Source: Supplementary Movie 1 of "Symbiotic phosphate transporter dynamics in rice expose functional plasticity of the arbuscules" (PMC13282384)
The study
Arbuscules are branched hyphal structures that arbuscular mycorrhizal fungi form inside root cortical cells, where the partners exchange nutrients. The authors image them live in rice roots and study the plant's symbiotic phosphate transporter PT11.

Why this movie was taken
It is part of the basic description of arbuscules over time, before PT11 is examined. A rice plant expressing pSCAMP:eGFP-SCAMP, colonised by Rhizophagus irregularis, was grown in an AMSlide chamber for non-invasive confocal imaging and returned to the growth room between time points. Green is eGFP-SCAMP, a plant membrane protein marking the peri-arbuscular membrane, which envelops the fungus inside the cell; it can also label the plasma membrane. The fungus itself is not labelled. Single panel, maximum intensity z projections, imaged every 2 h; printed clock 0 to 46 hours. The printed scale bar is 20 µm (the written description says 10 µm). Time points were aligned afterwards, so the image edges may shift.

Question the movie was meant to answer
How do the form and extent of individual arbuscules change over time, and how similar are they to one another?

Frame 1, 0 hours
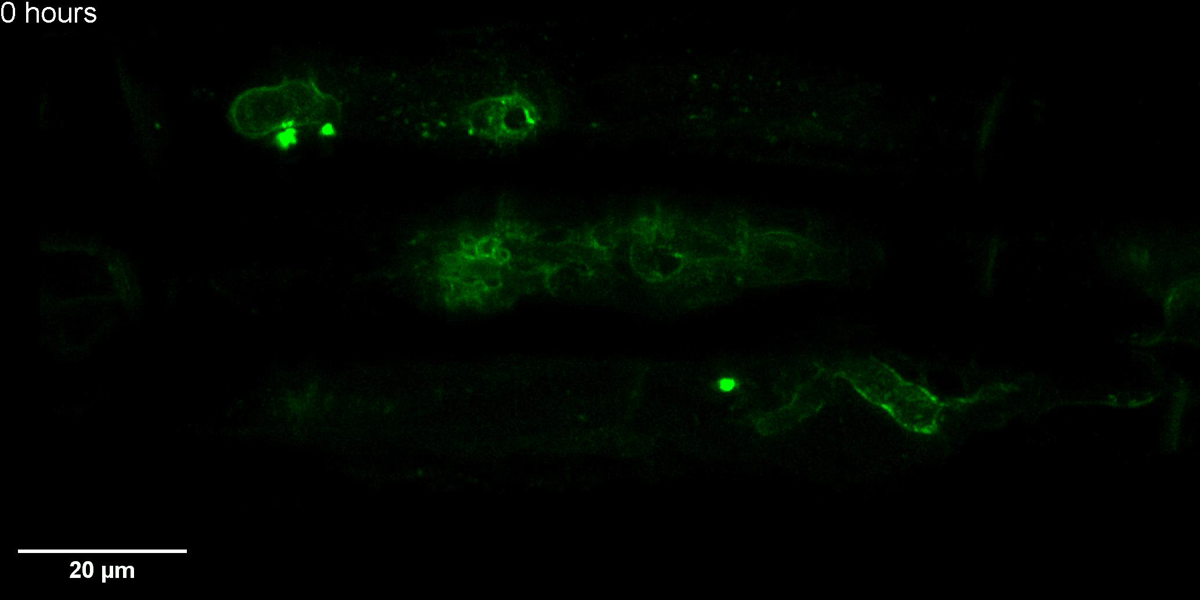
Rice cortical cells are hosting *Rhizophagus irregularis* here, at what look like different stages of occupation. In each colonised cell the fungus enters through the wall and branches, while the plant builds a peri-arbuscular membrane around every branch, so the fungus stays outside the cytoplasm. Work in other systems shows that phosphate crosses this membrane into the plant, through PT11 in rice, while lipids and sugars go to the fungus. Arbuscules are also known to be short-lived, developing and collapsing within days (PMC6224560) while the host cell survives. Following single arbuscules for 46 hours tests whether they share one timetable.

eGFP-SCAMP reports the plant's envelope, so the unlabelled fungus is inferred from the membrane outlining it. The middle cell holds the most elaborate arbuscule: a dense cluster of small membrane loops, probably fine branches in cross-section, grades into a looser network along the cell. The lower cell wraps a thick, kinked tube, likely a hypha or trunk with few branches; beyond a faint cross-wall, its neighbour in the row is almost unoccupied. The upper row contains only a rounded membrane compartment, a ring-like structure, scattered puncta and compact bright bodies. These could be an arbuscule beginning or the remains of one collapsing; a single time point cannot decide.

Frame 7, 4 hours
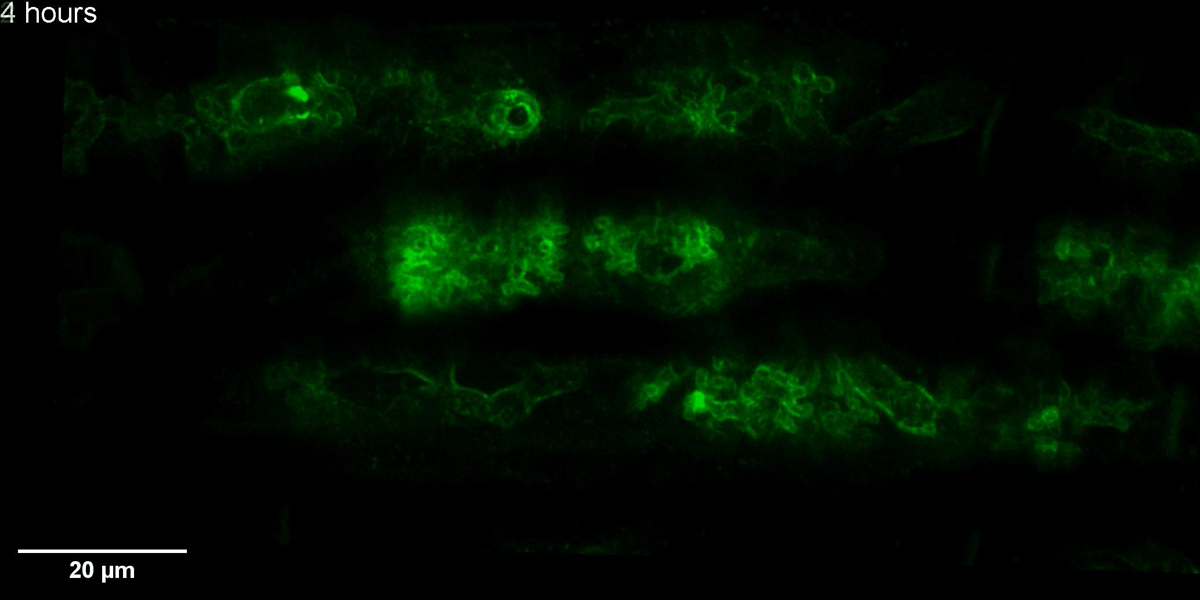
Rice cortical cells in all three rows are building arbuscules, with host and fungus apparently advancing together: each new fungal branch needs fresh plant membrane around it, probably delivered by targeted exocytosis, as in *Medicago* (PMC13655796). The middle cell's fine-branch cluster extends about 5 µm lengthwise by 4 hours, and a second cluster crowds around the rounded structure, possibly the host nucleus or a trunk. Stronger eGFP-SCAMP here probably reflects more membrane packed into the projection, though higher expression could add to it.

The upper row shows the sequence best. Beyond the ring-like structure, where there were only scattered puncta, a tapering tube against the cross-wall leads to angular outlines by 2 hours, probably an entering hypha and its coarse first branches, and fine looped branches fill in by 4 hours. The row's bright bodies are therefore compatible with growth, and collapse no longer looks likely there. In the lower row, fine branches surround the thick tube, while the almost empty neighbouring cell gains its own coarse outlines. Arbuscules also appear at the far ends of the middle and upper rows. The cells share a coarse-to-fine trend but remain staggered in time.

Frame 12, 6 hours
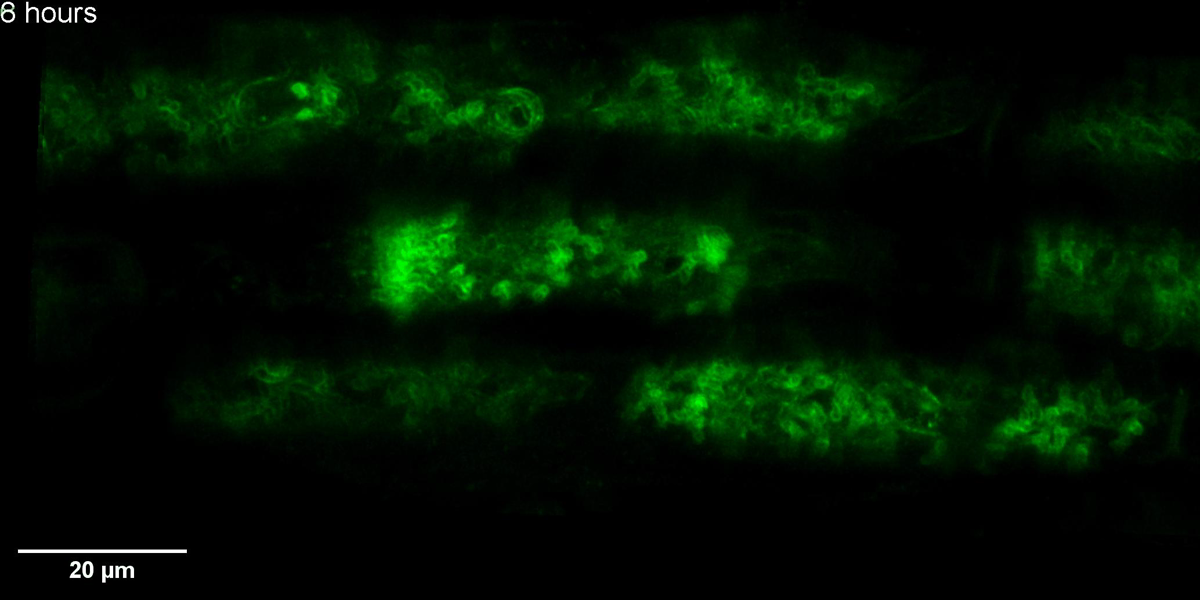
The upper and lower cells are still filling with fine branches, while the middle cell, the most advanced, has begun to remodel. In the upper cell, new loops occupy the stretch beside the ring-like structure and crowd around the large oval compartment, so the arbuscule now spans most of the visible cell. In the lower row, fine branches thicken the main arbuscule and a fuller cluster forms beyond it. In its sparse part, the sharp angular outlines give way to a faint mesh, consistent with side branches growing from the coarse ones, although blending with the next time point also softens outlines.

The middle cell keeps its dense cluster at one end, but elsewhere eGFP-SCAMP resolves into fewer, chunkier loops separated by dimmer gaps, and the rounded dark space narrows. Branches may be swelling or clumping, possibly an early step toward collapse, or simply rearranging. Sustained loss of fine loops would favour collapse.

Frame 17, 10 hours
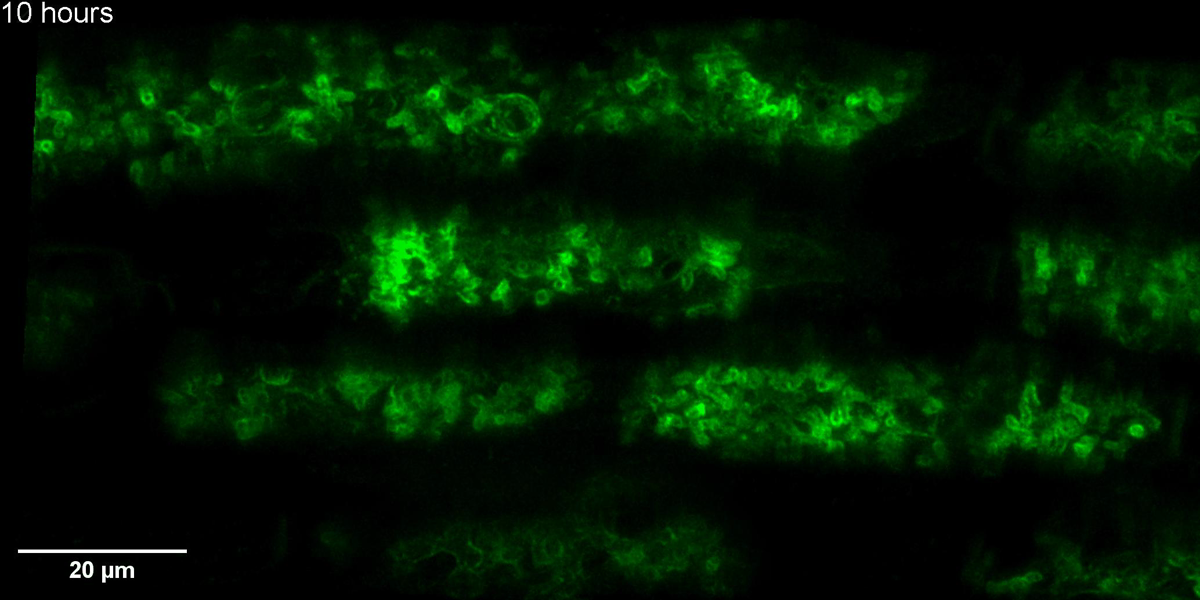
The arbuscules are still expanding, and their branches now seem to be thickening too. The least filled part of the lower row, probably a separate cell given the gap that persists beside its neighbour, changes most: its faint mesh gathers into lobed clusters of looped peri-arbuscular membrane by 8 hours, and these nearly fill it by 10 hours. In the upper row, eGFP-SCAMP goes from fine, tangled outlines to larger, separate hollow rings, and loops replace the compact bright bodies beside the oval compartment. The ring-like structure persists, which suits a nucleus or trunk.

The middle cell changes little. Its chunky bodies resolve as hollow loops, and its dense cluster remains. Because growing neighbours now acquire similar loops, my earlier suggestion of early collapse looks weaker; coarsening probably belongs to maturation, perhaps as branches swell.

A further row below now holds a network of thin, angular outlines. Its cross-walls were in view at 4 hours with almost no signal between them, and the cell then left the imaged area, so this arbuscule probably formed within about six hours. A change of depth could still contribute.

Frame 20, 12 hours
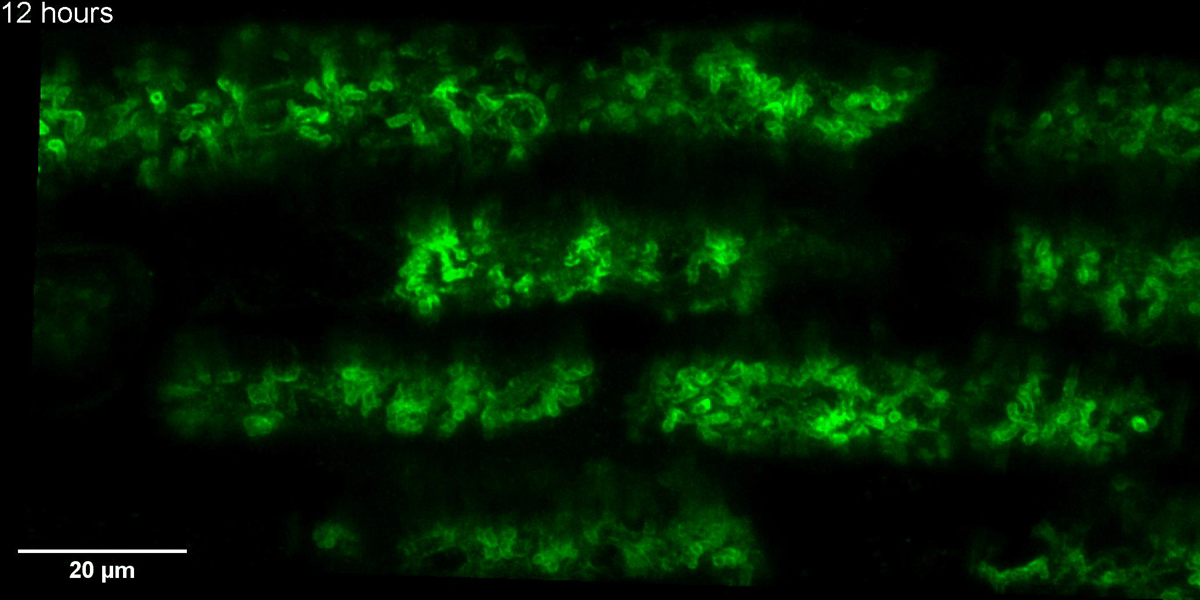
The middle cell's arbuscule, the most advanced here, is now losing ground while its neighbours keep maturing. Its dense cluster draws in at one end by a few micrometres and condenses into thick, very bright bodies around a dark gap, and the fine puncta beyond that end vanish. Because the opposite end of the same arbuscule stays put, misalignment is an unlikely cause. Branches there are probably shrinking or clumping, with peri-arbuscular membrane packed around them, so I reopen early collapse, which I discounted too readily at 10 hours. A focal change could still contribute.

The bottom row does the reverse. Its thin, angular outlines become fuller, brighter lobed clusters, repeating what the cell above it did earlier and supporting a young arbuscule there. In the upper row, loops now include short, thick, finger-like outlines, consistent with swelling branches. The cells appear to share a sequence but run it at different times.

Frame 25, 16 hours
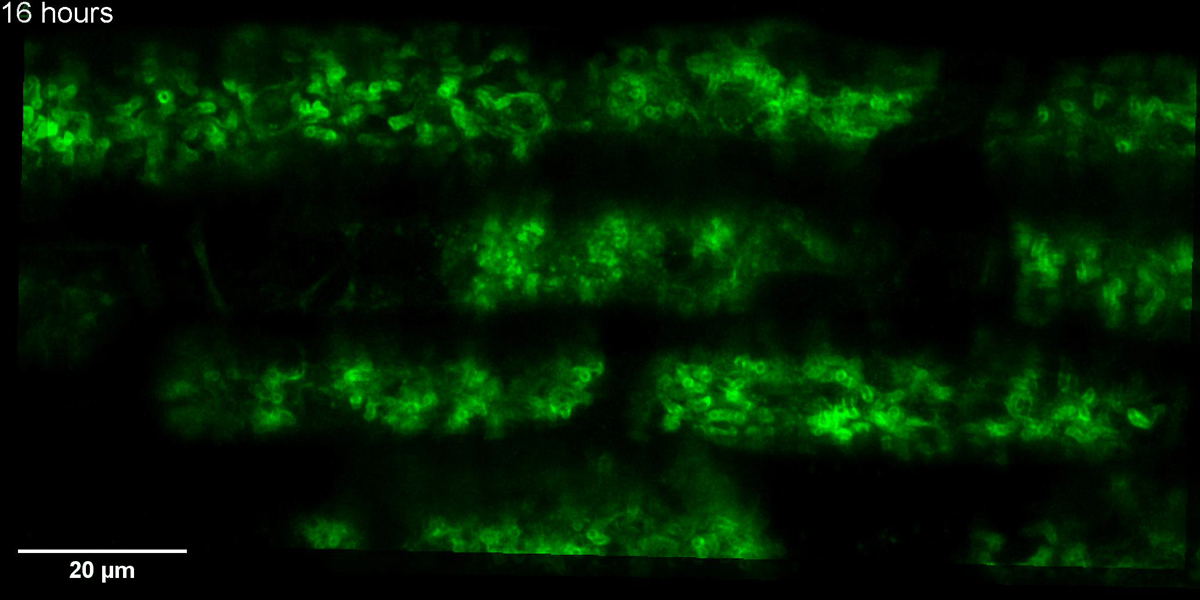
The middle cell's arbuscule is now probably collapsing from one end, which strengthens the case I reopened at 12 hours. Its retreating end draws in about 4.5 µm by 14 hours and a further 3.5 µm by 16 hours, while the opposite end and the neighbouring cells hold position. The thick bodies there break up into granular clusters with few clear hollow loops, so fine branches are probably being lost and their peri-arbuscular membrane crumpled or fragmented. Toward the opposite end, a smooth, bent band becomes visible by 16 hours, where a tapering outline was present from the start.

Scattered eGFP-SCAMP puncta appear beyond the retreating end by 14 hours, and thin strands cross that otherwise dark part of the row by 16 hours. The puncta could be endosomes retrieving membrane, and the strands cytoplasm or plasma membrane of a surviving host cell, but neither identity is shown. In *Medicago*, the MYB1 programme in the host drives degradation with hydrolases (PMC5784984).

The neighbouring arbuscules largely keep their hollow loops. The row below stays nearly unchanged, suggesting a mature plateau, so decline appears to be controlled cell by cell.

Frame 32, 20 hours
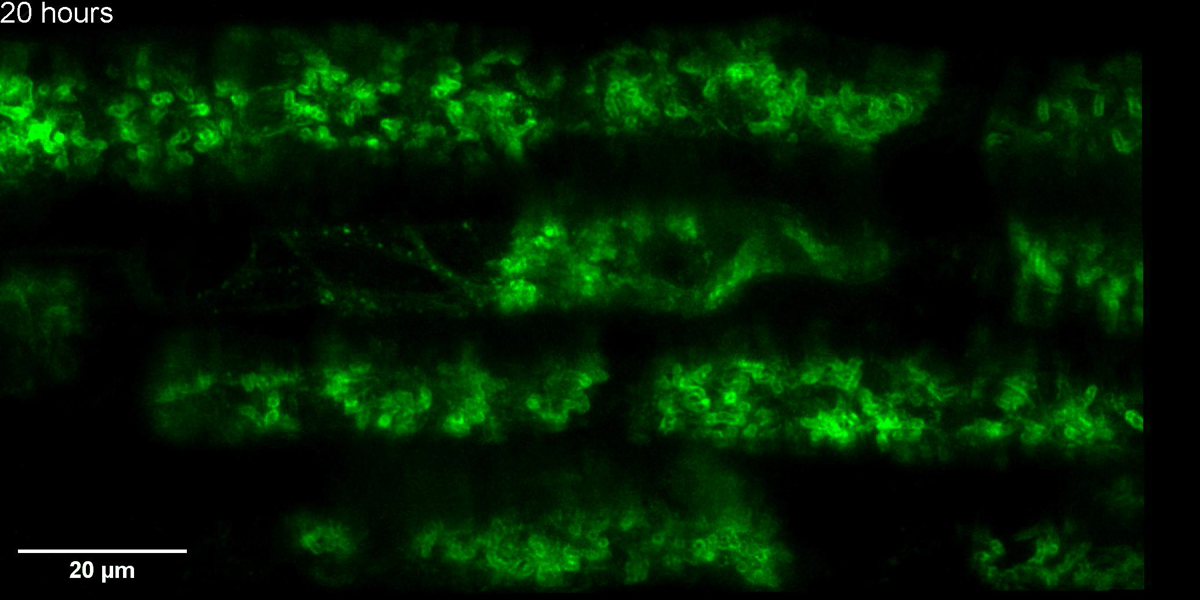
The middle cell is still dismantling its arbuscule, while its host cytoplasm appears alive and reorganising. The retreating end draws in more slowly, another 3–4 µm, about half of it by 18 hours, and the fine structure behind it merges into compact, granular membrane. Toward the opposite end, the smooth, bent band sharpens by 18 hours and is prominent by 20 hours. It is probably a trunk or coarse hypha, still wrapped in plant membrane and exposed as fine branches disappear, though folded membrane would look similar.

In the vacated space, a speckled, web-like patch appears by 18 hours. By 20 hours it has given way to a network of thin, punctate strands, many converging on the shrinking arbuscule. This rearrangement favours transvacuolar cytoplasmic strands in a living cell over static plasma membrane. The puncta may be vesicles or endosomes, but whether they carry membrane away is not shown.

The neighbouring arbuscules keep their hollow loops, so collapse remains confined to this cell among those clearly followed.

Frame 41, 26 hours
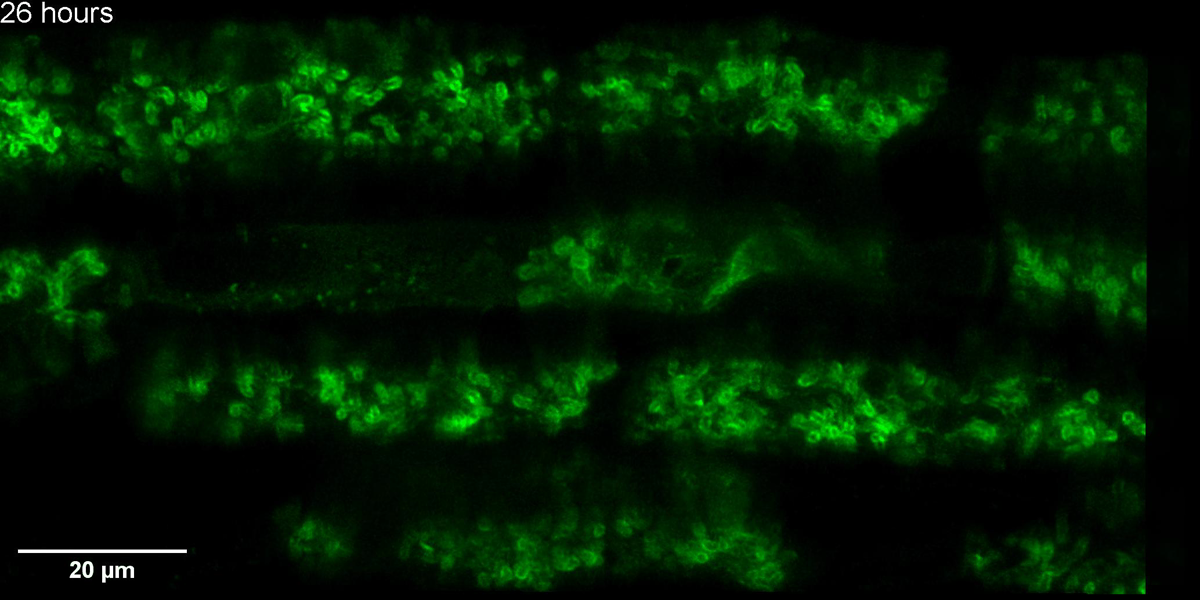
The middle cell is now losing or dispersing its peri-arbuscular membrane more than pulling it inward. The arbuscule's retreating end moves only another 2–3 µm, but its packed membrane thins and dims, especially between 24 and 26 hours, while neighbours stay bright, arguing against general bleaching. Blunt lobes emerge by 24 hours and resolve as a few rounded, hollow outlines, so some swollen or collapsed branch stubs remain enveloped; my 16-hour reading of crumpled or fragmented membrane was too broad. The bent band persists, consistent with a trunk outlasting fine branches.

In the vacated space, the strand network has broken up by 22 hours, though a curved strand studded with puncta still crosses at 24 hours and lies closer to the cell margin by 26 hours. The host has probably redistributed cytoplasm to its periphery as its vacuole expands, though neither is labelled.

Farther along this row, a diffuse patch becomes a thick, forked structure by 22 hours, then gains hollow-ended lobes. This is probably a young arbuscule branching, although a focal change or exposure of an older trunk remains possible. The upper row's loops become more distinct, without comparable loss.

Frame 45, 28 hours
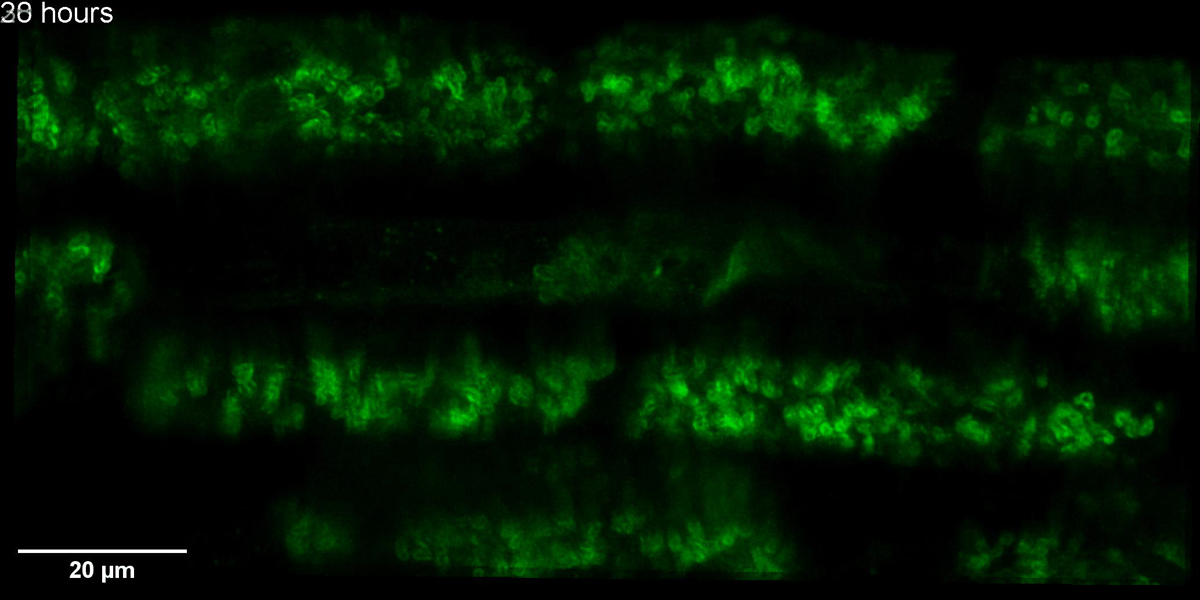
The middle cell is nearing the end of its collapse, with little fine-branch structure left to hold peri-arbuscular membrane. The rounded, hollow outlines that survived at 26 hours shrink and blur into a small granular mass, while the retreating end moves only another 1–2 µm. The bent band persists, now the clearest remnant, which fits a trunk outlasting its branches. eGFP-SCAMP also fades from the puncta and cell outline in the vacated space. Host membrane is probably being recycled or degraded, although lower promoter activity or a focal change could contribute, and some neighbours dim slightly too.

Farther along this row, the forked structure curves into an arch by 28 hours, and small rounded outlines sharpen on the far side of a dark space, partly encircling it. Branches growing around a vacuole or nucleus would explain this and strengthen the young-arbuscule reading, without excluding a focal change. At the row's far end, another arbuscule turns granular and its edge draws in by about 2 µm, possibly the start of a second collapse. Most other neighbours keep their hollow loops.

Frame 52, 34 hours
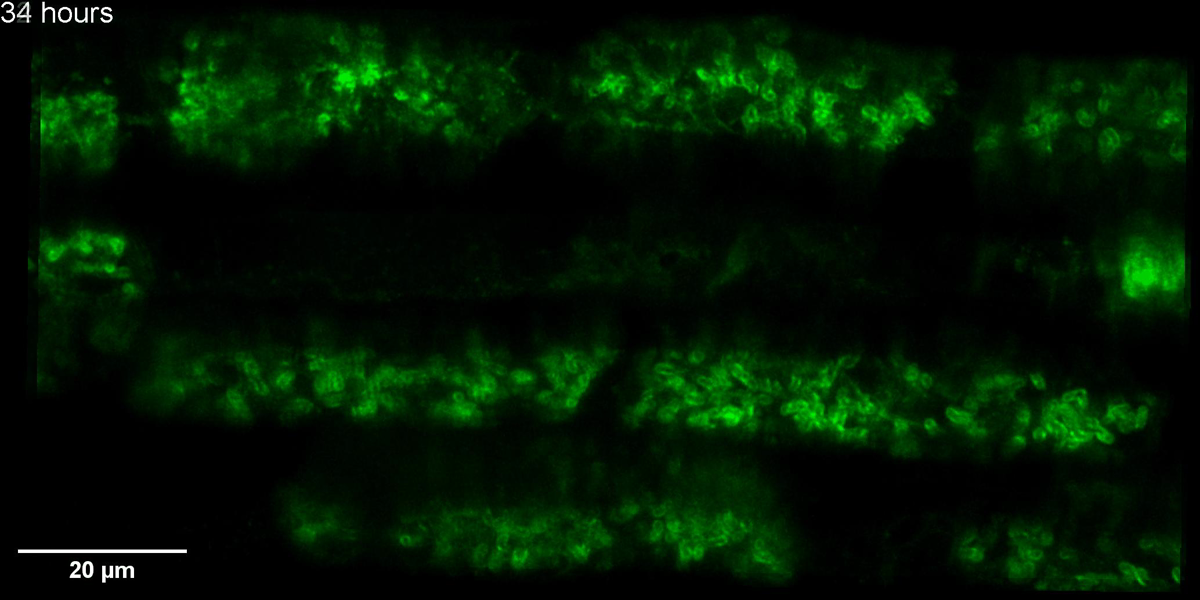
Collapse is no longer confined to the middle cell: at least three more arbuscules now follow, roughly 16–20 hours later, supporting a shared sequence on staggered timetables. At the far end of the middle row, another arbuscule retreats steadily, about 11 µm in six hours, and packs its peri-arbuscular membrane into a compact bright mass, leaving a few puncta behind. In the upper row, hollow loops in two adjacent arbuscules break into granules and puncta between 30 and 32 hours. Both draw back from their shared cross-wall, opening a gap about 5 µm wide that only a thin strand spans by 34 hours. The membrane left is denser and loops are scarce, so branches are probably shrinking and their membrane crumpling.

The original collapsed arbuscule fades to a trace, and even its trunk-like band nearly disappears; puncta at the cell margin show briefly at 32 hours, so some host membrane remains. Meanwhile the young arbuscule at the opposite end of this row resolves into hollow branches around its dark space, and the lower rows keep theirs.

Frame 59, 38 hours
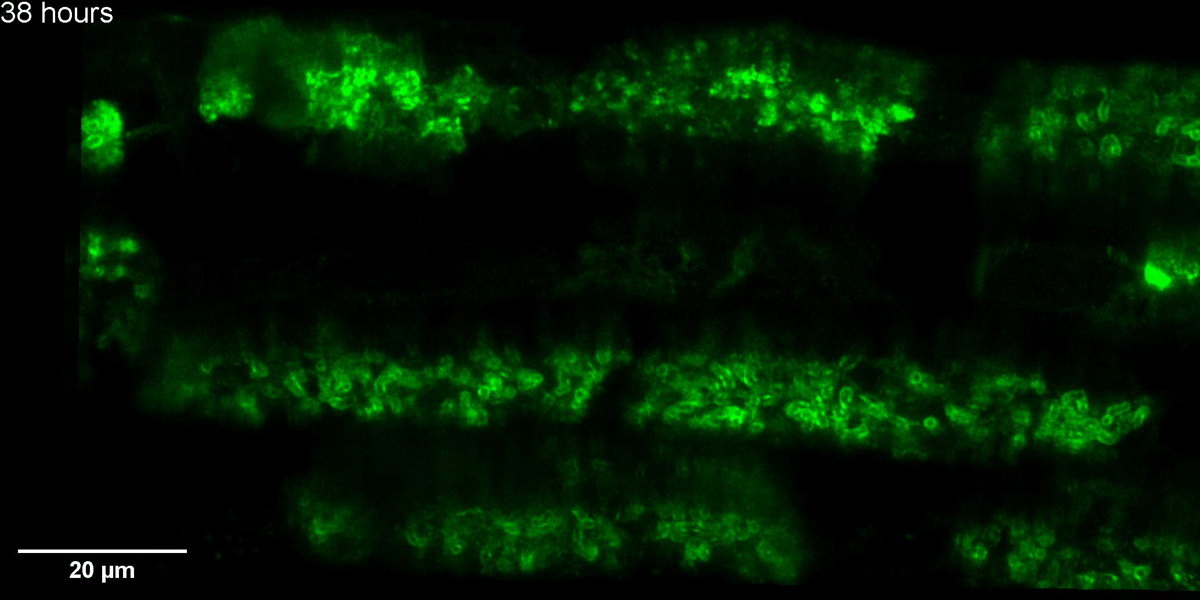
Collapse is spreading along the upper row, where arbuscules shrink into compact islands rather than fading evenly. One arbuscule splits: its outer lobe draws in by about 4 µm and shrinks to a small knot, most clearly between 36 and 38 hours, while the rest packs into a bright cluster. The haze left between them is probably host cytoplasm or out-of-focus membrane. Its neighbour turns granular and retreats about 4 µm at its far end, and the arbuscule at the row's near end rounds into a dense ball trailing a thin strand, possibly a hypha or cytoplasm. Loss of fine branches with their membrane packed onto the remnants would explain all three.

In the middle row, the second collapsing arbuscule tightens further, while the first one's trunk-like trace persists. Its vacated space shows many eGFP-SCAMP puncta at 36 hours but almost none at 38, so imaging depth probably decides whether this thin layer of host membrane is seen. The young arbuscule there shows rounded bodies and is brightest at 36 hours; the same change of depth could explain its dimming at 38. The lower rows and the upper row's far arbuscule keep hollow loops, so timing remains cell-specific.

